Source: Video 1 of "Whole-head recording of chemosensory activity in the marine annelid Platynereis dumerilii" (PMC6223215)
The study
The authors hold living early juveniles (about 6 days old) in a microfluidic device, without anaesthetic, with the head exposed to flowing seawater. They deliver dissolved chemicals (1-butanol, amyl acetate, glutamate or sucrose, 10 µM) and record calcium across the head.

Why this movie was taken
It is an example recording of the antennal and ventral mushroom body (MB) regions. GCaMP6s, from injected mRNA, is expressed in all cells (greyscale, brighter when calcium rises). One panel shows what appears to be a single horizontal confocal plane. Labels: ant, antenna (its cell bodies lie at the base of the appendage); MBv L and MBv R, left and right ventral MB regions. In the study each plane was imaged at 1 Hz, and 15 s chemical pulses and 15 s seawater flow controls were separated by 20 s rests. Playback is 5x real time. The movie has no clock, scale bar or stimulus mark; which chemical was used, and when, is not known.

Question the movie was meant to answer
Does calcium change in the labelled regions during the recording, and if so where, when and on which side?

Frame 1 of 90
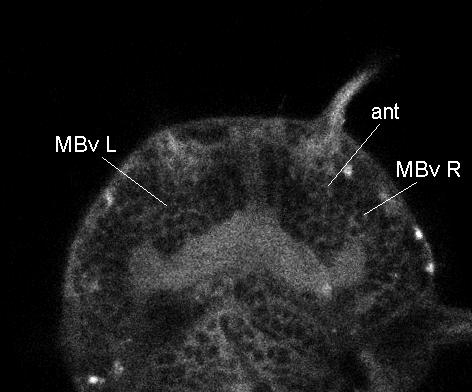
The head of this juvenile worm is a chemosensory brain laid open in one optical plane. Sensory neurons with cell bodies at the base of the antenna send dendrites out into the appendage, where they meet the flowing seawater, and axons inward to the neuropil, the synapse-rich core that crosses the midline as a thick band. The ventral mushroom bodies flank it as clusters of small, packed cell bodies; in annelids they are thought to process chemical cues. When a dissolved chemical opens channels in a sensory cell, directly or through receptor signalling, depolarisation lets calcium in, GCaMP6s brightens, and downstream neurons may follow within a second or so. The experiment asks which regions respond, and whether both sides do.

At present the labelled regions look quiet. The antennal and both mushroom body cell bodies are dim rims around darker nuclei, as expected if the sensor stays mostly in cytoplasm at low calcium. The neuropil and antennal shaft look brighter, probably because they are packed with nucleus-free processes, so this need not mean activity. Only the right antenna lies in the plane. A few intense spots near the antennal base and along the head margin could be active cells, gland contents or autofluorescence; only their change over time can tell.

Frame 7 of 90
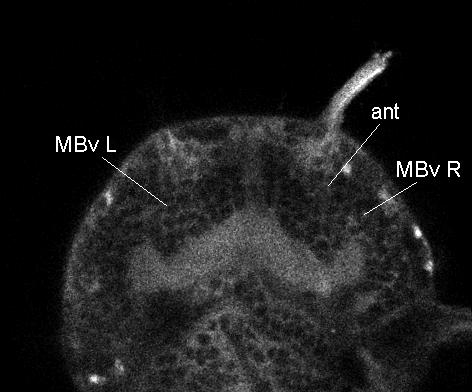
The right antenna has just moved on its own, and the labelled neurons show no calcium response. For most of the interval the system stays at baseline; then, between two consecutive frames, the distal antenna becomes sharp and bright all the way to its tip, where fine projections, probably sensory cilia, come into view. Such a sudden gain in length and detail fits a shaft swinging or tilting into the optical plane better than sensor brightening alone. The brain cells, the tissue behind the neuropil and the fold at the side of the head stay in place, so the appendage probably bends independently of the head. A muscle twitch or a change in the water stream could do this; the frames cannot separate them.

Calcium entering the sensory dendrites could add to the shaft's brightness, but their cell bodies at the base remain dim, as do both mushroom bodies. The intense spots persist throughout, which makes brief calcium transients a less likely explanation for them.

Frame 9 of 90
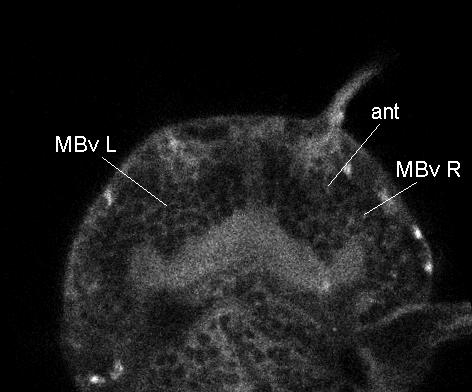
The antenna has swung out again after holding its pose for two frames, and the antennal and mushroom body neurons still show no clear calcium rise. In a single frame step the antenna loses its tip and the projections there, and the rest of the shaft dims, while a bright patch becomes visible where it joins the head. At the same moment the fold of tissue at the side of the head, behind MBv R, changes its outline. The brain itself stays in register, as does the tissue behind the neuropil, so the appendage and the fold move while the neurons under study hold still.

Falling calcium could dim the dendrites but would not hide the tip in one frame, and GCaMP6s in other neurons usually fades more gradually. A brief local contraction of muscle is a likely cause in this unanaesthetised animal, though flow could also push the parts that project into the stream. The patch at the antennal base is probably tissue uncovered by the new pose; if it later fades without movement, calcium becomes more plausible.

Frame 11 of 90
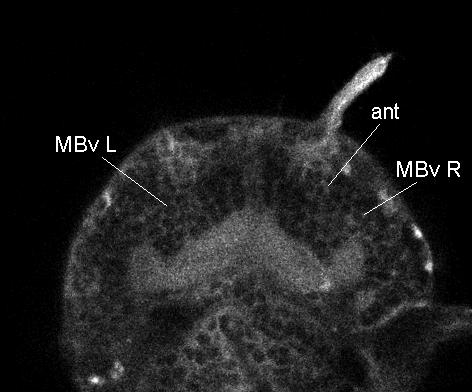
The antenna is swinging back into the plane, and its neurons still show no clear calcium response. The shaft returns in two steps: first it regains its tip, with bright flecks along a thin strip, then its full width fills in brightly. That order fits an optical section first grazing the shaft and then passing through its core of dendrites. The fold behind MBv R shifts a little too, but the brain and the tissue behind the neuropil hold their positions, so this is movement of the appendage and the head's edge rather than of the whole head. Repeated excursions now make a single twitch and relaxation too simple; recurrent muscle contractions or unsteady flow are both possible.

The patch at the antennal base is no longer distinct, but it was lost during movement, so its fading is not evidence of calcium. Calcium may add to the dendrites' brightness, yet the antennal cell bodies, where a spreading signal should appear, stay dim, as do both mushroom bodies.

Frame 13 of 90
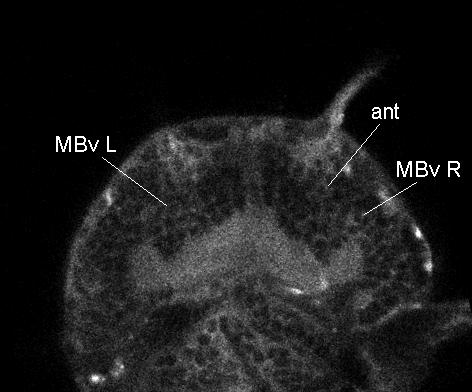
A neurite at the rear edge of the right neuropil has probably just fired, while the antennal and mushroom body neurons still show no clear calcium rise. A short, intense streak appears there between two consecutive frames, beside a spot that has been bright from the start. Its thin, straight form along the neuropil margin suits a bundle of axons or a single process filling with calcium. Brain cells keep their positions in this step, so a whole-head shift does not account for it, although a small local change in depth could still contribute; a smooth fade in still tissue would favour calcium.

The antenna leaves the plane in roughly the reverse of how it entered: its bright core first narrows to a streak, with flecks and fine projections at the tip, then the tip disappears and the shaft dims. The fold behind MBv R moves in that second step, and the patch at the antennal base returns with this pose, as in the previous outward swing, which strengthens the view that it is tissue uncovered by the antenna's position. Repeated muscle contraction or flow could drive these recurrent poses.

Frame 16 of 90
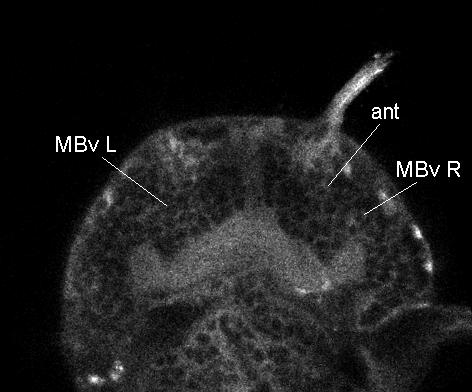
The streak at the rear edge of the right neuropil is fading as a calcium transient would, and the antennal and mushroom body neurons still show no calcium rise. The streak peaks one frame after it appeared and then declines smoothly. It takes no sudden step when the antenna moves, and the tissue around it holds still from frame 15. Clearance of calcium from an active process is now more likely than a structure leaving the plane. No butanol is marked yet, so this is probably spontaneous activity.

The antenna stays dim and tipless for three frames, then regains its bright dendrite core and the projections at its tip in a single step, while the patch at its base becomes less distinct. The fold behind MBv R shifts earlier, while the antenna is still out of the plane, and is still when the antenna returns. The two therefore move separately, as local muscles might make them, though uneven flow remains possible.

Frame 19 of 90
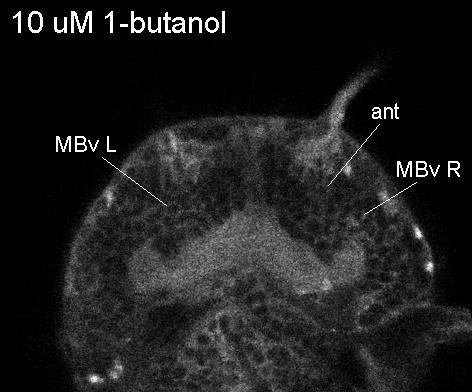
The worm now enters its marked exposure to 10 µM 1-butanol, an on-screen caption that settles the chemical and approximate onset, but the antennal neurons have not yet visibly responded. Their cell bodies remain dim through the first three marked frames, as do both mushroom bodies. Odour may still be reaching the antenna, or early calcium changes may be too small to see.

The antenna loses its bright core and tip just as the caption appears, then stays dim, with its basal patch visible again as in earlier outward poses. The brain, the tissue behind the neuropil and the side fold all hold still, so the shaft has bent independently of the head. Switching the water stream could push it, although the antenna made the same movement before the marking and muscle contraction remains possible. A calcium drop is less likely to hide the tip.

The streak behind the right neuropil keeps fading smoothly in still tissue, which fits decaying calcium from activity that began before butanol.

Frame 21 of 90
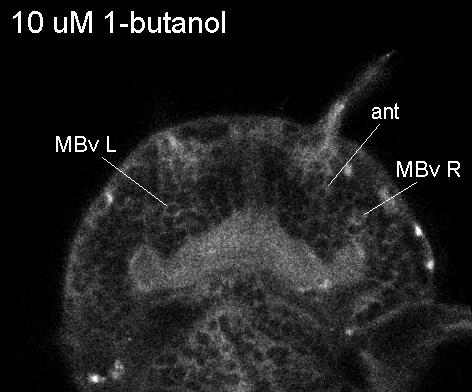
Calcium begins to rise across the chemosensory system in the fourth marked butanol frame. Both labelled mushroom body cells brighten together, by about a third to two fifths, as separate flecks that have not yet closed into rings. The neuropil brightens in the same frame, most at its front and lateral margins, where input fibres and mushroom body processes probably lie; its central part gains about 8-10 per cent. The process running from the antenna toward the antennal label starts to rise too, by about 11 and then 17 per cent, although its cell body is not yet distinct. Sensory input and its central targets therefore switch on within a frame or two, too close to order securely.

The antenna bends through the plane during this onset: the whole shaft brightens, then its distal half dims while a thin tip stays visible. Its brightness cannot be read as dendritic calcium. The brain stays in register, and similar antennal swings before butanol brought no brightening of these cells, so movement explains the rise poorly. A bright spot also appears at the inner end of the tissue fold behind MBv R; whether it is active or carried into the plane is unclear.

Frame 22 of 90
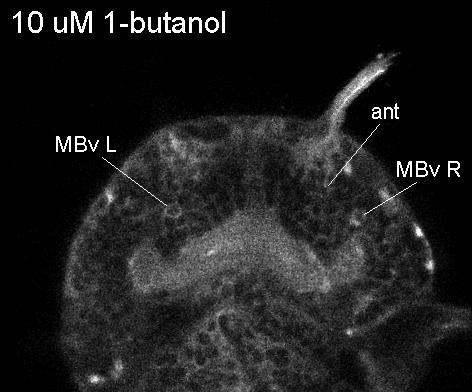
Mushroom body cells on both sides are taking up more calcium, in the sixth frame of the butanol exposure. At MBv L one cell body now stands out as a closed bright ring around a dark nucleus, as expected of calcium-bound GCaMP6s in the cytoplasm, and beside MBv R a small cell or cluster brightens further. A second cell on the left, close to the head margin and lateral to MBv L, also lights up, and a small cell between the antennal label and the neuropil begins to. Most neighbours stay dim, so the response is selective.

The neuropil is brightening too, along its front edge and around both lateral lobes, where compact bright points are probably active terminals or processes; its rear part does not follow. This pattern suggests that many fibres, more than the few lit cell bodies, carry the response into the synapse-rich core. The antennal process gains about a fifth while its cell body shows at most a faint trace at the label. The antenna swings back into the plane in this step, but earlier returns brought no such rise. The streak behind the right neuropil has faded to its starting level.

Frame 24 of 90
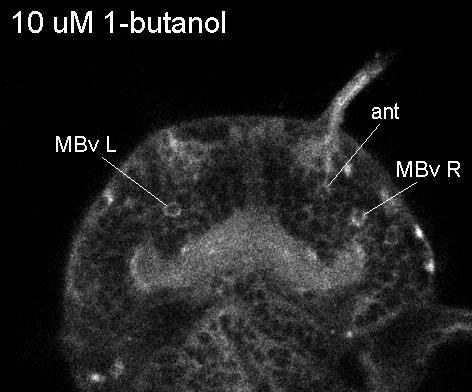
The neuropil is now near the height of its response, while calcium in mushroom body cells keeps growing on both sides through the eighth marked butanol frame. The front edge and both lateral lobes of the neuropil glow, by about 16-18 per cent at the midline and 25-35 per cent in the lobes, and the bright points first seen on the left front edge persist. The rear neuropil stays flat, so synaptic activity is probably concentrated where chemosensory and mushroom body fibres arrive. At MBv L the same cell stays a bright ring, at MBv R the signal becomes a brighter, partly closed rim, and the cell near the left head margin strengthens with them.

The beaded process from the antenna becomes clear, now nearly half above its starting level, and ends at a faint rim at the label. It rises ahead of that cell body, as expected of a sensory dendrite filling with calcium from its exposed end. The brain holds its position while the antenna tilts out, so tilt alone is a poor explanation. A fainter ring emerges lateral to MBv R, probably a weaker or slower responder, although a change in depth could have helped reveal it.

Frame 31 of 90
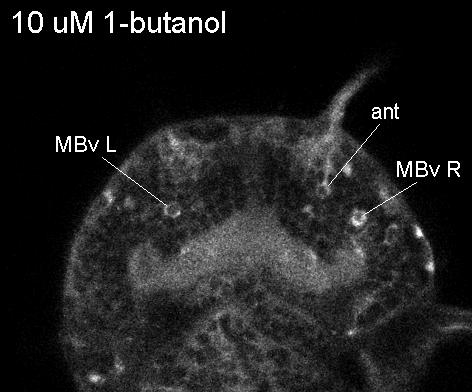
The antennal sensory neuron has now joined the response fully: calcium doubles in its cell body while mushroom body activity grows on both sides through the fifteenth marked butanol frame. The faint antennal rim becomes a clear ring joined to the beaded process, as expected of a soma and its dendrite. The dendrite approaches its maximum first, at about 55 per cent above rest, while the soma is still climbing. Both stay visible as the shaft swings in and out, so tilt explains them poorly.

The MBv R cell closes into a complete ring and roughly triples its resting signal, becoming the strongest of the labelled responders; MBv L and the cell near the left head margin reach about twice theirs. The small cell between the antennal soma and the neuropil brightens steeply and stays bright. The neuropil holds its earlier rise without growing further, including a bright strand at its margin below MBv R. In nereids the mushroom bodies contain sensory cells that probably detect chemicals as well as interneurons (PMC8445025), so these cells may sense butanol directly or be driven by other sensory neurons.

Tissue at the rear edge of the imaged region more than doubles its signal in one frame and then fades smoothly. Such abrupt onset and gradual decay suggest a separate calcium event, perhaps in muscle or gland, with no shown link to the odour.

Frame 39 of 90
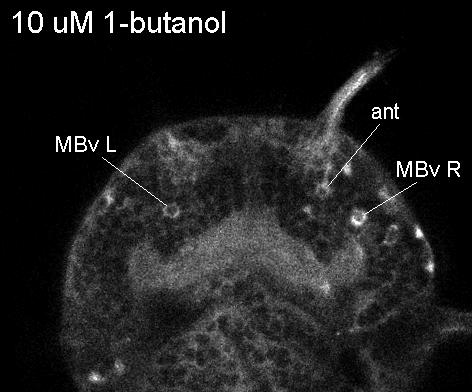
The butanol response is passing through its peak, but its parts turn over at different times. Neuropil activity is already falling while most cell bodies stay high: at the midline it drops from about 12 to 7 per cent above rest, and both lateral lobes decline. The antennal dendrite is past its maximum, yet its soma is still near its highest level, a little more than double rest. MBv R peaks at about three times its resting signal, the small cell between the antennal soma and neuropil peaks and begins to fall, and MBv L and the left marginal cell weaken slightly. A shrinking input with calcium lingering in the somata would produce this order, as sensory drive adapts or fewer terminals stay active; slow GCaMP6s decay would stretch the somatic signal.

Two slower cells move the other way. The ring lateral to MBv R keeps brightening, and a small cell near the front margin, between the midline and the antennal base, continues a gradual rise. They may be driven indirectly or have slower calcium handling.

The antenna stays mostly out of the plane, then swings in at the last frame without altering these trends. The spot at the rear edge of the right neuropil, which had dimmed during the exposure, recovers its pre-butanol brightness; it could be a structure moving in depth, so this is not a new response.

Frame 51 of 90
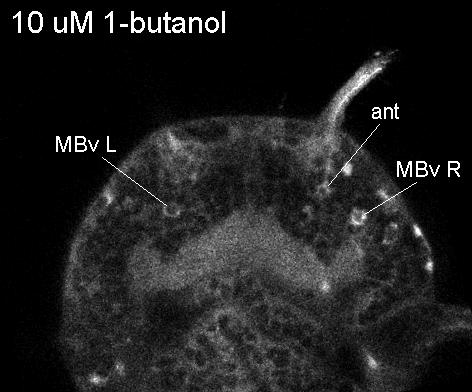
The butanol response is declining while the caption still marks the stimulus. The neuropil is nearly back to rest: its midline falls to within about 3 per cent, and the right lateral lobe loses close to half of its remaining rise. Cell bodies follow more slowly. The antennal soma and its dendrite weaken, the small cell between that soma and the neuropil fades, MBv L becomes fainter, and MBv R dims slightly but remains the strongest labelled responder. Unresponsive tissue changes by only a few per cent, so bleaching does not explain the fall. Falling synaptic drive followed by calcium clearance would fit this order, but the frames cannot show whether receptors, firing or delivery changed.

The ring lateral to MBv R holds its level and the small cell near the front margin still rises, so the decline is not shared by every cell and is unlikely to come from focus alone. The antenna is bright and in the plane at the end while its soma is fainter, so the two signals do not track each other.

A bright patch appears behind the right tissue fold in one step while the fold is moving, then persists. It may be tissue carried into the plane, or calcium in muscle that moves the fold.

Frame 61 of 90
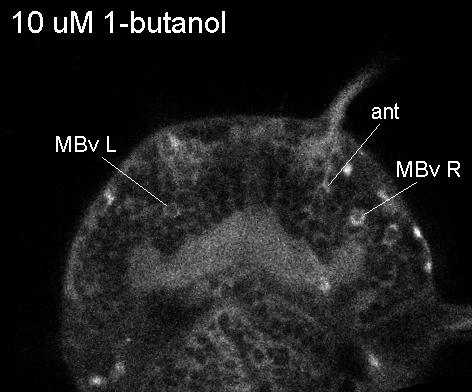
The butanol response keeps decaying, and the early responders have now lost roughly a third to a half of their peak rise. MBv L, the antennal soma and the small cell beside it fall in near parallel, as does MBv R, which looks longer-lasting mainly because it started much higher. The neuropil has returned to rest at the midline and almost so in the right lateral lobe. With little visible synaptic activity left, pumps and exchangers are probably clearing calcium faster than it enters. The antenna twice leaves the plane and once returns brightly without its soma recovering, so tilt alone explains the fade poorly, though it blurs the thin soma ring at the end.

The two slow cells lag behind. The ring lateral to MBv R reaches its maximum, about 80 per cent above rest, and the small cell near the front margin peaks before starting to decline; a thin process runs from it toward the antennal base. Their delay suggests indirect input or slower calcium handling.

The caption has lasted about 45 frames. If the pulse lasts 15 s, as in the study, frames must be well under a second apart and the decay is happening during stimulation, as adaptation would predict; at one frame per second, odour washout would be equally plausible.

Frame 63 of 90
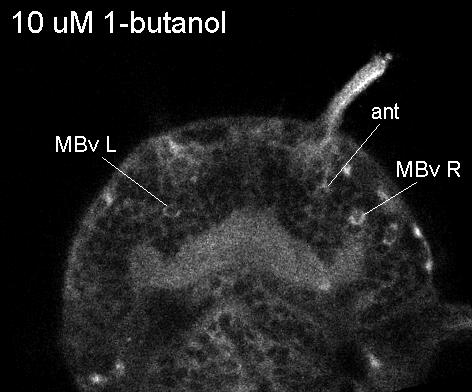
Calcium is still draining from all the responding cell bodies, with no sign of renewed input. The antenna swings back into the plane in two steps, first showing its shaft and fine tip projections, then its full bright core. Its soma does not brighten with it: the ring is faint but still at about half of its peak rise, while the dendrite is close to rest. Because that soma was clearly lit in a similar pose during the peak, real calcium clearance explains its fade better than tilt.

MBv R and MBv L are likewise at a little over half and a little under half of their own peaks, so the two sides and the antenna are recovering at similar relative rates even though MBv R looks brightest. The neuropil is at rest, which makes continuing synaptic drive less likely than slow removal of calcium, although input from outside this plane cannot be excluded. The ring lateral to MBv R has started to weaken from its late maximum.

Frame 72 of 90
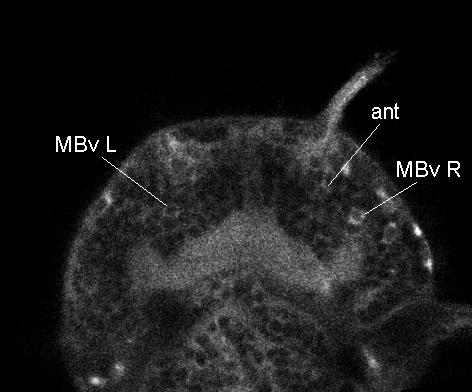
The butanol marking ends between frames 65 and 66, and the responding neurons simply continue toward baseline, with no visible burst or sudden drop at that point. The antennal soma falls from about a third to a fifth of its peak rise and its dendrite reaches rest. MBv L sinks almost into the background, and MBv R weakens to a dim, incomplete ring. The cell lateral to MBv R, which peaked late, now falls to about half of its maximum. The antenna stays bright and in the plane from frame 66 to 71 while all of these fade, so calcium clearance explains the decline better than tilt; its later dimming at frame 72 is again movement.

The caption spanned 49 frames. If it marks one 15 s pulse, each frame is about 0.3 s, and the neuropil and dendrite had already declined well before the odour was switched off, favouring adaptation. If frames are 1 s apart, the caption outlasts the pulse and washout remains possible. The residual somatic signal is probably slow calcium removal and slow GCaMP6s decay, though lingering input cannot be excluded.

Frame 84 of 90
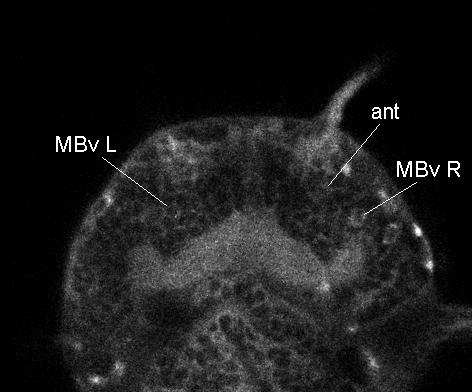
The chemosensory cells are nearly back to rest. The antennal soma reaches baseline, MBv L has no persistent ring left, and MBv R fades to a thin, weak rim at about a fifth of its peak rise. When the antenna swings fully into the plane at frames 79-82, with bright core and tip projections, its soma stays dark, so shaft brightness still follows movement rather than the sensory neuron's calcium.

The cell lateral to MBv R holds at about half of its late maximum and is now almost as distinct as MBv R. It was dim before butanol, so it still carries a raised signal, probably from slow clearance or lingering input; a small change in depth could add to it.

No labelled region rises after the marking ends, but two unlabelled sites behind the brain brighten again. The spot at the inner end of the fold behind MBv R returns at frames 73-75, and the tissue at the rear edge of the imaged region rises abruptly at frames 77-78 and then fades. Both had brightened a few frames into the exposure. The repeat could mark flow being switched on and off, spontaneous activity in muscle or gland, or movement into the plane; two events cannot separate these.

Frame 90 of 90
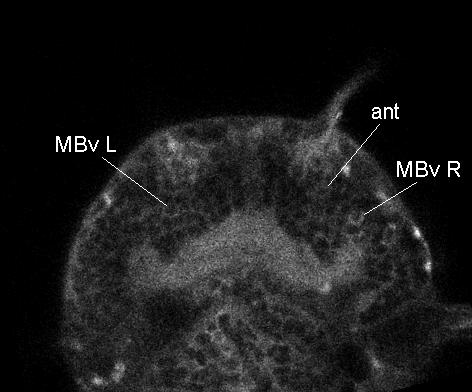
The recording ends with the brain close to its pre-butanol state and no new calcium response in the labelled regions. The antennal soma and MBv L stay indistinguishable from their neighbours, while MBv R keeps a thin rim that is still fading slowly, to about a sixth of its peak rise. The cell lateral to it remains a recognisable ring but has lost more than half of its late maximum, so it is recovering on a slower schedule rather than standing unchanged. The antenna stays dim and out of the plane throughout, and brain tissue holds its position. The late event at the rear edge of the imaged region dies away smoothly.

Overall, calcium rose within a few frames of the butanol mark in the neuropil, in a few mushroom body neurons on both sides, most strongly at MBv R, and in the right antennal dendrite and then its soma, and began to fall before the marking ended. This supports chemosensory activation, but one exposure without a visible flow control cannot exclude a mechanical contribution, and the left antenna was never in view.

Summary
Chemosensory neurons in this worm's head turn dissolved chemicals into depolarisation and calcium entry, which GCaMP6s reports. At rest (frames 1–16) the labelled neurons stayed dim while the right antenna repeatedly swung through the plane; the brain itself barely moved, so shaft brightness followed position. One streak at the rear of the right neuropil flared at frame 13 and decayed smoothly, probably spontaneous activity. A caption marked 10 µM 1-butanol in frames 17–65. From frame 20 calcium rose together in cells at MBv L and MBv R, in the front and lateral neuropil and in the right antennal dendrite; the antennal soma followed by frames 23–24. The neuropil peaked near frames 25–30 and had lost half of its rise by about frames 36–45. Somata peaked later, near frames 30–41, at about three times rest at MBv R and a little over twice rest at MBv L and the antenna, and fell to half of their peaks by about frames 60–66. By frame 90 only a faint rim remained at MBv R and a ring lateral to it. The 49-frame caption matches a 15 s pulse only at about 0.3 s per frame. On that scale the response began about 1 s after the mark and declined during it, as adaptation would predict; at 1 s per frame, washout remains possible.

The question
Yes: calcium very probably rises in all three labelled regions during the marked butanol exposure. Both mushroom body regions and the antennal dendrite respond from frame 20, with the antennal soma clear by frame 24. MBv R is the strongest. Frames 1 and 16 show the quiet state, 20–24 the onset, 31–39 the somatic peak, 61 the decay and 90 near-recovery. The movie answers where and when clearly in frames, because the brain stayed in register while the antenna moved. It answers side and cause only partly. The left antenna is out of view, seconds cannot be assigned securely, and one exposure without an identifiable flow control cannot separate chemical from mechanical stimulation.

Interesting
First, the neuropil response is broad and short, while few somata respond and stay lit longer. Its front edge and both lateral lobes brighten and its rear does not. This may be arriving sensory input that adapts while calcium lingers in the cell bodies; different calcium handling in terminals is an alternative. I am confident of the timing and moderately so of the cause. Sensor targeted to sensory terminals or to mushroom body cells would test it.

Second, mushroom body cells start with the antennal dendrite and before its soma is clear. Nereid mushroom bodies contain sensory cells that probably detect chemicals (PMC8445025), so some may sense butanol directly; input from unseen neurons is also possible. I am unsure. Faster volumetric imaging, and removing the antennae, would decide.

Third, two cells are slow: one lateral to MBv R peaks near frame 58 and another near the front margin near frame 55, when others are already falling. They could receive indirect input or clear calcium slowly, and a drift in depth could contribute. My confidence is moderate. Repeated pulses with seawater controls and a calcium-insensitive marker would separate these.

